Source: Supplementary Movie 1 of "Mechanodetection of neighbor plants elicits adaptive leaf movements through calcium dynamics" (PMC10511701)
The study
In dense stands, the leaf tips of neighbouring Arabidopsis rosettes touch, and leaves can respond by moving upward from the petiole base. The authors ask how touch at the tip is sensed and how information reaches the petiole, using mutants, drugs, transcriptomes and live imaging.

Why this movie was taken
It is the basic recording of a touched leaf in plants with no mutation in the pathways tested. The plant (Col-0, about 4 weeks old) expresses UBQ10pro::GCaMP3, a cytosolic calcium sensor (green, brighter when calcium rises). One leaf, the fifth youngest, is seen from above through a stereomicroscope, in the dark apart from the fluorescence light: tip at the top, blade with main vein and leaf hairs (trichomes), petiole below. Touch is by an inert transparent tag placed gently against the leaf tip, at about 2 min according to the methods. Single panel; the clock shows minutes and seconds, 00:00 to 20:56; about 3.4 s per movie frame (85 x real time). No scale bar.

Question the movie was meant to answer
Does cytosolic calcium change in the leaf when its tip is touched and, if so, when and where?

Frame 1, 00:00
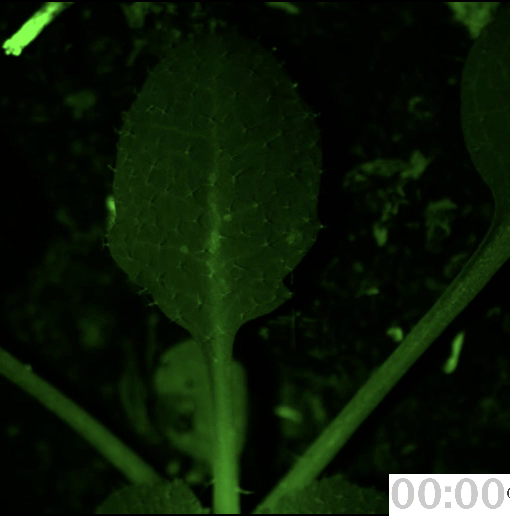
This Arabidopsis leaf has two parts with different jobs. The thin blade intercepts light and, at its tip, is the first part to meet a neighbour. The petiole raises or lowers the leaf, and in upward leaf movement cells on the lower side of its base elongate more than those on the upper side. The tip and the petiole base are centimetres apart, so a touch must be converted into a signal that travels, and the midrib vasculature is one possible route. Cytosolic calcium is a candidate for an early step. Pumps hold it near 100 nM, far below the levels in the wall and vacuole, so opening channels would raise it within seconds, and GCaMP3 would brighten.

The leaf is now at rest, before the tag is placed. GCaMP3 is uniformly dim across the blade, including the tip and most trichomes, so no calcium wave is under way. The lower midrib is brighter in an uneven streak, with a few small spots beside it, which could be local calcium activity or simply more sensor in those cells; whether they fluctuate will help decide. The petioles, including those of neighbouring leaves, are also brighter. Because GCaMP3 is a single-intensity sensor, tissue thickness and expression probably contribute, so changes over time in one place will be more informative than differences between tissues.

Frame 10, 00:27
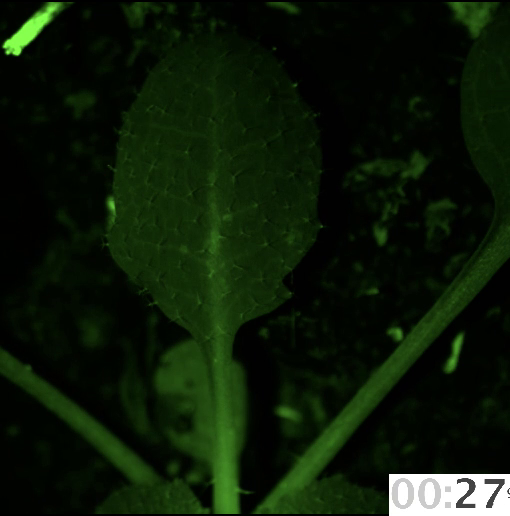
The untouched leaf has no travelling calcium signal, but a few of its cells seem to be coming down from small, local calcium rises. The spots beside the lower midrib and the one near the blade margin fade over these 27 s, and the midrib streak loses some of its patchiness. Over the same time the rest of the blade brightens by about 2 to 4%, so bleaching or a dimmer lamp cannot explain the fading, and calcium activity is favoured for the spots. Pumps and exchangers clearing calcium into the vacuole, ER and wall would probably produce such a decline over tens of seconds.

The small general brightening also occurs in the untouched neighbouring leaf, by about 3%, while the soil does not brighten. Blue excitation light is a plausible cause, since phototropins raise cytosolic calcium after activation by blue light (PMC4915525), but a gradual change in the sensor or tissue is also possible. What started the spots is not visible. Nothing spreads from them and the tip stays dim, so the baseline before touch is free of waves but already drifting upward.

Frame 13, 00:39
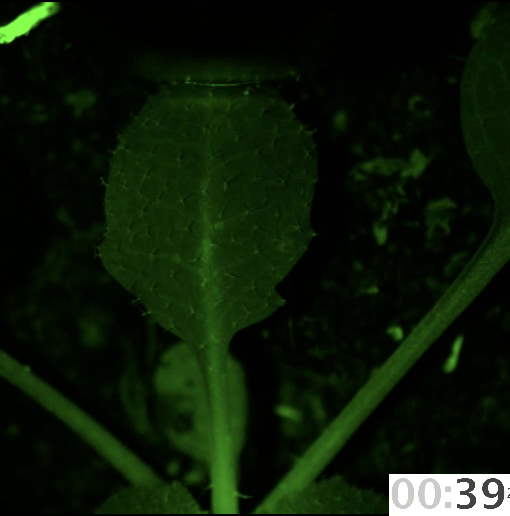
The leaf has now been touched: the tag meets its tip between 00:33 and 00:36 on the movie's clock, earlier than the roughly 2 min in the methods. The contact loads more than the tip. The whole blade shifts slightly toward the petiole and to one side, and the upper petiole moves with it, so the stiff midrib probably passes some bending strain down the leaf. Cells far from the tip could therefore sense force directly, as well as receive a signal from it.

Only a few seconds in, GCaMP3 shows no clear rise spreading from the tip. The brief brightening at 00:36 coincides with a blurred, moving blade, and it has largely gone by 00:39. The faint band beside the tag runs parallel to its straight edge, so it may be optical or a fold in the blade; a calcium rise there should strengthen or spread. Mechanosensitive channels may already be opening in the pressed epidermis or trichomes, but the tag obscures much of the contact site.

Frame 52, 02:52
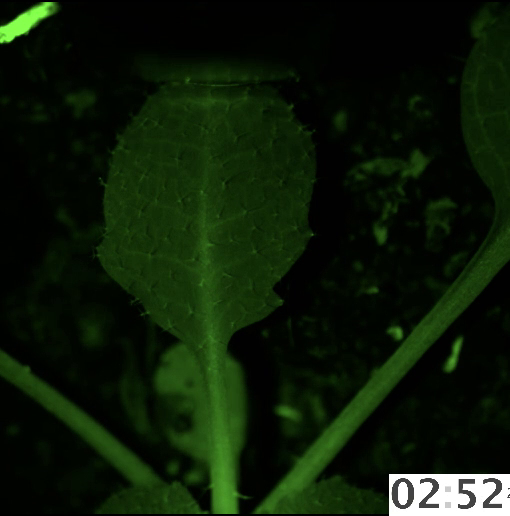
The held leaf shows no calcium wave in the roughly two minutes after contact; instead, small groups of its cells have brief, separate rises. A patch near the blade margin, already bright before touch, flares again to a peak at about 01:00, becomes more diffuse by 01:24 and is gone by 01:47. A spot beside the midrib simply continues the fade it began before contact, and a fainter patch on the opposite side of the midrib appears around 01:47 and is lost by 02:07. This rise and fall in place supports local calcium entry followed by clearance. Touch need not have caused these events, though bending strain might contribute.

Behind them, all the plant tissue keeps brightening gently: the blade by about 13 to 17%, the untouched neighbouring leaves by about 9 to 17% and the petiole by up to about 13%. This continues the drift seen before contact, so it is not a touch response. The band beside the tag only keeps pace with the blade, favouring a fold or optical effect. In wounded Arabidopsis, calcium waves run along veins at about 100 to 500 micrometres per second (PMC9586480), so gentle contact evidently has not triggered that fast response here; a slower signal remains possible.

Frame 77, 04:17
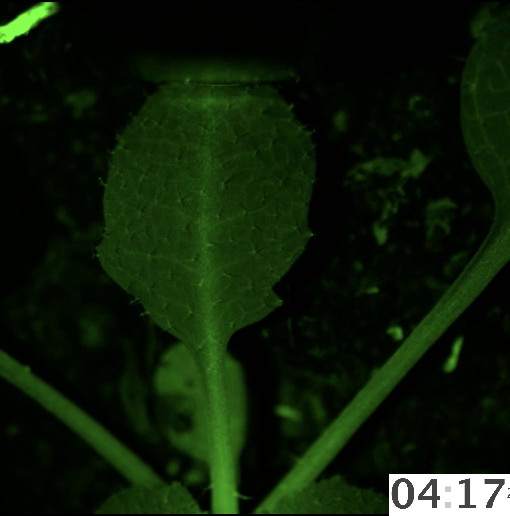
The touched leaf now begins a calcium rise of its own near the contact, about three minutes after touch. From about 03:17 GCaMP3 strengthens along the upper midrib and in the band beside the tag, most where the two meet. By 04:17 that point is about 30% brighter than at 02:52, while the neighbouring leaves and petioles have gained only about 3 to 8%, as part of the general drift. This weakens my earlier reading of the band as only a fold or optical effect: its shape may be mechanical, but its cells now probably contain more calcium.

The rise is graded along the leaf. The upper third of the midrib brightens over much the same minute as the band, the midrib at mid-blade lags and gains less, and the blade base only follows the neighbours. The diffuse edges suggest that cells in and around the vein participate, perhaps as channel opening slightly outpaces clearance, or as an activating chemical spreads out from the contact. Touch is therefore the likely cause; blue light shared by all the tissue would not favour the tip.

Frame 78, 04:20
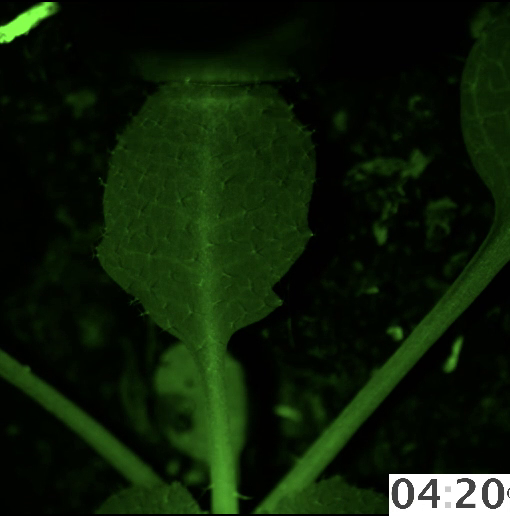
The touched leaf's calcium state appears to hold over these 3 s. GCaMP3 stays raised along the upper midrib and in the band beside the tag, with no new front moving into the blade or toward the petiole. The slow rise noted before has not visibly changed pace, as expected if cells in and around the vein keep a small excess of calcium entry over clearance.

What does change affects every plant in view at once. The touched blade, its petiole, the neighbouring leaves and their petioles all brighten by about 3 to 7% in a single step, the neighbours as much as the touched leaf, while a faint, unfocused haze appears beyond the tip on the far side of the tag. A calcium response would not begin simultaneously in touched and untouched leaves, so this is probably stray light or something moving near the tag, and it should not be read as calcium. The blade, its trichomes and the petiole have not shifted, so no new bending strain is visible yet.

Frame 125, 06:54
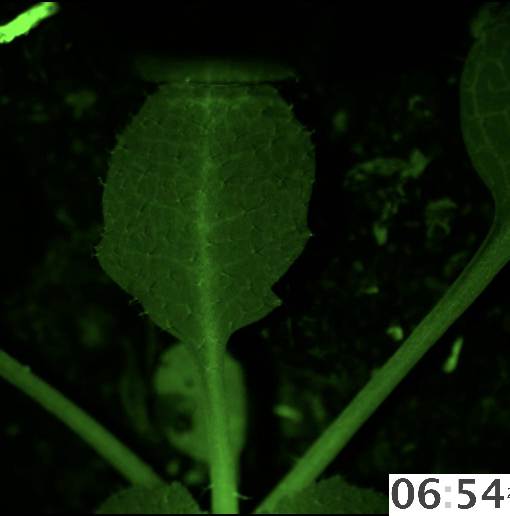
The touched leaf completes a first, modest calcium rise that spreads from the contact zone to mid-blade and weakens as it goes. The stray haze and part of the general brightening vanish by 04:34, but the upper midrib and the blade around it go on rising. Relative to the untouched neighbours, GCaMP3 peaks near the tag at about 04:45 to 05:00, some 25 to 30% up, and in the blade beside the midrib at progressively later times, reaching mid-blade at about 06:10 with less than 10%. Beside the tag it has already begun to ease, so the cells there are probably clearing calcium while others are still gaining it.

By 06:54 the broad glow has become more closely tied to the veins: the midrib is patchy at mid-blade, and the even band beside the tag has broken up, with faint branches alongside. Cells in or around the veins therefore probably hold more calcium than the blade between them, although thicker vein tissue also adds signal. The general brightening of untouched leaves slows by about 06:00. The lower petiole brightens no more than the neighbours, so this first signal is not seen to reach it.

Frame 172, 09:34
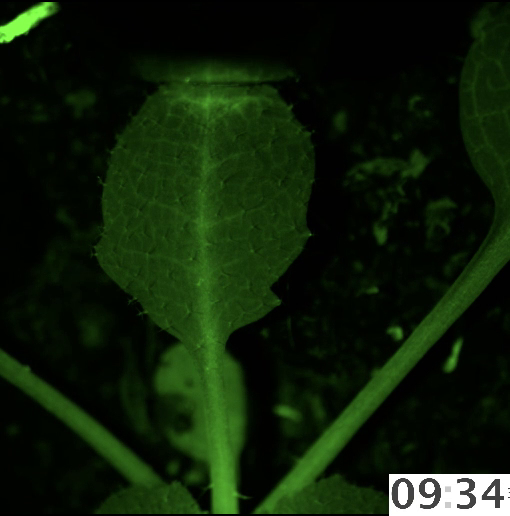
The touched leaf now starts a second, stronger calcium rise next to the contact, after the first one has eased. The upper blade below the tag at first dims slightly or levels off. From about 07:24 to 07:50 GCaMP3 then strengthens in the band beside the tag, first where it meets the midrib and along one side. By 09:05 to 09:34 it is clearly brighter on both sides, about 40% up at the midrib since 06:54, with short branches into the adjoining blade that resemble small veins. Cells in or around these veins are probably gaining calcium over minutes, far more slowly than a single opening of channels followed by clearance would produce.

The midrib at mid-blade stays level and the untouched neighbouring leaf barely changes, so continued blue light is a poor explanation. Something local is favoured, such as sustained strain keeping calcium channels active or a chemical signal building up in compressed tissue. A deepening fold could add signal, but the branching and the nearly unchanged blade outline make it an incomplete explanation. The rise spreads only a short way, with no front yet travelling toward the petiole.

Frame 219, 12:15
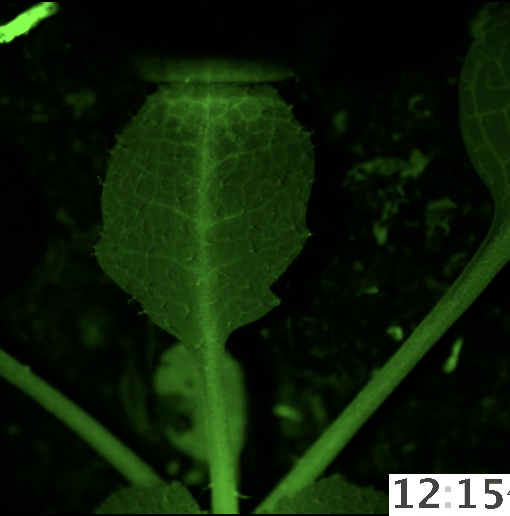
The touched leaf's second calcium rise is now moving out of the contact zone toward the petiole. At 10:05 to 10:25 GCaMP3 is strongest in the band and its short branches, which reach their maximum at about 11:20 to 11:55. By 11:21 the signal outlines small vein loops farther down and begins to fill the tissue between them, so blade cells there are probably joining in. By 12:15 the raised zone covers roughly the upper fifth of the visible blade, its edge having advanced by only about 4 to 5% of that length per minute, and the band itself is just starting to soften.

The midrib and larger lateral veins, some as far down as mid-blade, also sharpen from about 10:44, well ahead of the filled zone. Veins therefore probably carry the signal faster than cell-to-cell spread carries it across the blade. As the leaf holds its shape, a transmitted signal is more likely than new strain, perhaps an amino acid such as glutamate in the wall space or calcium-triggered calcium release. The lower petiole brightens only as neighbouring petioles do; the lowest midrib and uppermost petiole exceed them by at most about 10%, too little to count as arrival.

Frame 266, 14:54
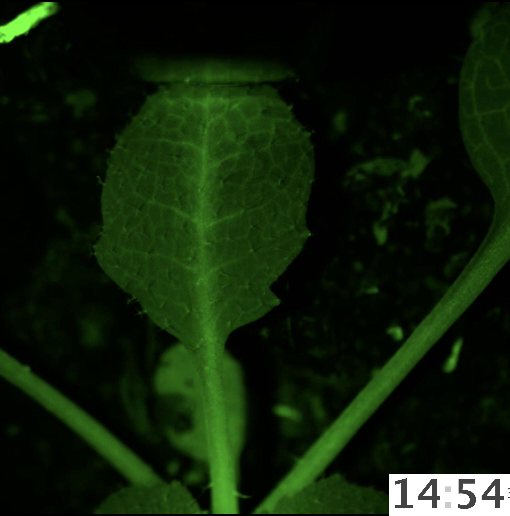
The touched leaf's calcium rise is passing from the contact zone into the vein network of the upper and middle blade, while the first cells to respond are starting to recover. The band beside the tag fades from about 12:15 onward, losing roughly a tenth by 14:54. The tissue between the vein loops just below it peaks later, at about 13:30, and then dims and evens out. The midrib farther from the tag is still gaining. The upper lateral veins reach their sharpest at about 13:10 to 14:05 and can be followed far toward the margins, with finer loops between them clearer by 14:54. The untouched leaf's veins hardly change over this time, so this sharpening probably belongs to the touch response.

A rise moving toward the petiole with decline behind it suggests a slow wave: cells in or around veins probably admit calcium as an activating signal reaches them, then clear it with pumps and exchangers. The signal could be relayed by each cell or simply spread through the wall space. The tag remains in place, so the decline beside it weakens my earlier idea that sustained strain alone keeps channels open; desensitisation is plausible. The petiole still follows its neighbours, so arrival there is not demonstrated.

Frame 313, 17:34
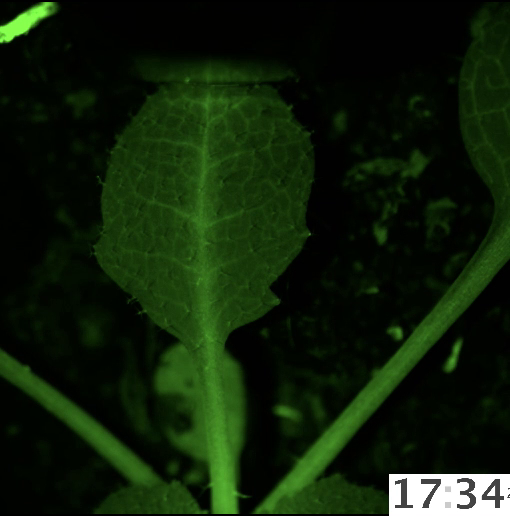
The touched leaf is recovering from the tip downward, while its weakening calcium wave makes a last advance along the midrib. The midrib at mid-blade reaches its maximum only at about 15:00 to 16:30, three to five minutes after the contact zone, and at roughly a quarter above the untouched tissue compared with about three quarters beside the tag. Next to the tag and in the upper blade GCaMP3 fades throughout, and by 17:34 the tissue within the vein loops is dimmer, leaving the midrib and loops as thinner lines. Calcium pumps and exchangers are probably outpacing entry even though the tag is still in place, which again points to adaptation or desensitisation of the entry pathway.

The lateral veins near the blade base do not sharpen, and the lower midrib and petiole show no rise of their own. A fully self-renewing wave should have kept its strength, so a signal that spreads and weakens with distance fits better. The untouched neighbouring leaf also shows a clear vein network, so some of the remaining vein contrast is probably sensor amount or tissue structure. If information reaches the petiole, it may do so without a calcium rise detectable here.

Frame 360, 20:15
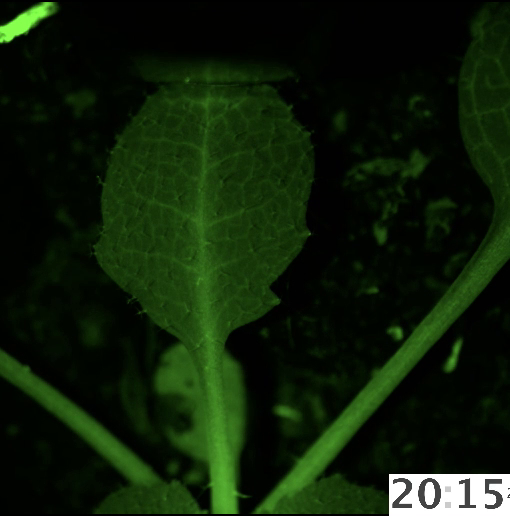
The touched leaf continues to recover, with calcium declining across the upper and middle blade and no second front. Beside the tag and in the upper midrib GCaMP3 loses about another 15%, as much as in the preceding interval, so that by 20:15 the contact zone is only about 5% above the trend of the untouched leaves. The upper midrib, which responded later, still keeps more of its rise. The upper and mid-blade lateral veins are also fainter, which suggests that part of their signal was calcium, now being cleared by pumps and exchangers. The lower petiole and the untouched neighbouring leaf stay steady, so general bleaching or a lamp change is a poor explanation.

The tag still appears to be in place, so lasting contact does not maintain the calcium response, which supports adaptation of the entry pathway. The petiole shows neither a calcium rise nor movement. When the leaf tip is given far-red light, upward movement begins only after about 4 h (PMC9839380), so its absence here is not informative. The blade's transient could still start a longer-lived electrical, hydraulic or chemical signal, but this recording cannot show which, if any, reaches the petiole.

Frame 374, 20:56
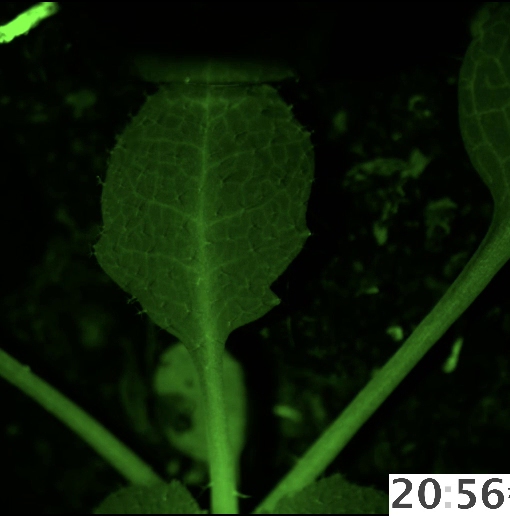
The touched leaf ends the recording close to a steady state, with no new calcium rise over these last 41 s. GCaMP3 is at most marginally dimmer beside the tag and along the upper midrib, as expected if pumps and exchangers are finishing the clearance already described. The vein network remains visible, but so does that of the untouched neighbour, so the remaining pattern need not mean raised calcium. Neither petiole changes.

Overall, the blade answers touch in two slow episodes. A modest rise near the contact from about 03:17 spreads weakly to mid-blade and eases; a stronger one from about 07:30 builds beside the tag, moves along the midrib and lateral veins to mid-blade while weakening, and fades from the tip downward although the tag stays in place. Both start at the contact, which makes touch the likely cause, although half a minute of baseline and one leaf cannot exclude spontaneous activity. A gentler brightening shared by untouched leaves began before contact and is not part of the response. No calcium wave is seen reaching the petiole base, so any message to it probably uses another signal or a calcium change too small or deep to detect here.

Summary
A leaf touched at its tip must convert force into a signal that travels through the blade, and cytosolic calcium is one candidate. Before contact (00:00-00:27) GCaMP3 shows no wave, a few fading spots, and a slow brightening of all plant tissue that continues after touch, mainly until about 06:00, in untouched leaves as well. The tag meets the tip at 00:33-00:36. For over two minutes the leaf adds only small, local rises. From about 03:17 a first, modest rise appears in the contact zone and upper midrib; it peaks there at 04:45-05:00, reaches mid-blade weakly by about 06:10, and eases. From about 07:30 a second, stronger rise builds beside the tag. It peaks there at 11:20-11:55, in the blade just below at about 13:30, and in the midrib at mid-blade at about 15:00-16:30, with only a third of the strength. Recovery follows in the same order, although the tag stays in place, so calcium entry probably adapts while pumps and exchangers clear the excess. The lower petiole brightens only as its neighbours do, and the petiole does not move.

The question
The movie answers it largely. Calcium does change: near the contact first, about three minutes after touch, then in a stronger wave that moves down the midrib and lateral veins to about mid-blade between 07:30 and 16:30, weakening on the way, and is nearly gone beside the tag by 20:56. Its origin at the contact and its absence from the untouched leaves make touch the likely cause. The upper lateral veins sharpen transiently at about 10:44-14:05, whereas the neighbour's veins gained most of their contrast before 04:00, so this sharpening is probably part of the response. In the paper's companion recordings of a *glr3.1 glr3.3 glr3.6* mutant and of the trichome-less *gl1*, one plant each, no comparable bright front leaves the tip. No calcium wave is seen reaching the petiole base; the lowest midrib and uppermost petiole exceed neighbouring petioles by at most about 10% for a time, too little to interpret. A single-intensity sensor, one leaf, a short baseline and no mock-touched control remain limits.

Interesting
1. All plant tissue brightens from before touch, including untouched leaves, while soil does not. The companion recordings also show slow brightening of untouched tissue. Blue excitation could raise calcium through phototropins, or chloroplast movement could alter the signal. I am sure of the change, unsure of its cause. Image untouched plants, a ratiometric sensor and *phot1 phot2* mutants under the same light.

2. Under one lasting contact the calcium rises twice, and the second edge crosses the blade at about 4-5% of the visible blade length per minute. Even for a blade 3 cm long that is only about 20 micrometres per second, slower than vascular wound waves at 100-500 and nearer the local, diffusion-like waves after touch (PMC9586480). An amino acid spreading in the wall space and activating GLR channels would fit; adapting channels could explain the fading. I am fairly sure of the pattern, unsure of the carrier. Add a scale, image apoplastic glutamate, and repeat the touch at intervals in wild type and *glr* mutants.

3. The trichomes under the tag may be the sensors. In a companion recording, trichomes brushed at the tip brighten within seconds and send out rings of calcium, as reported for brushed leaves (PMC8904797). Here the tag hides that step, so the three-minute delay may be travel or build-up out of view. I have moderate confidence. Touch single tip trichomes and image the whole leaf until the vein wave appears or fails.

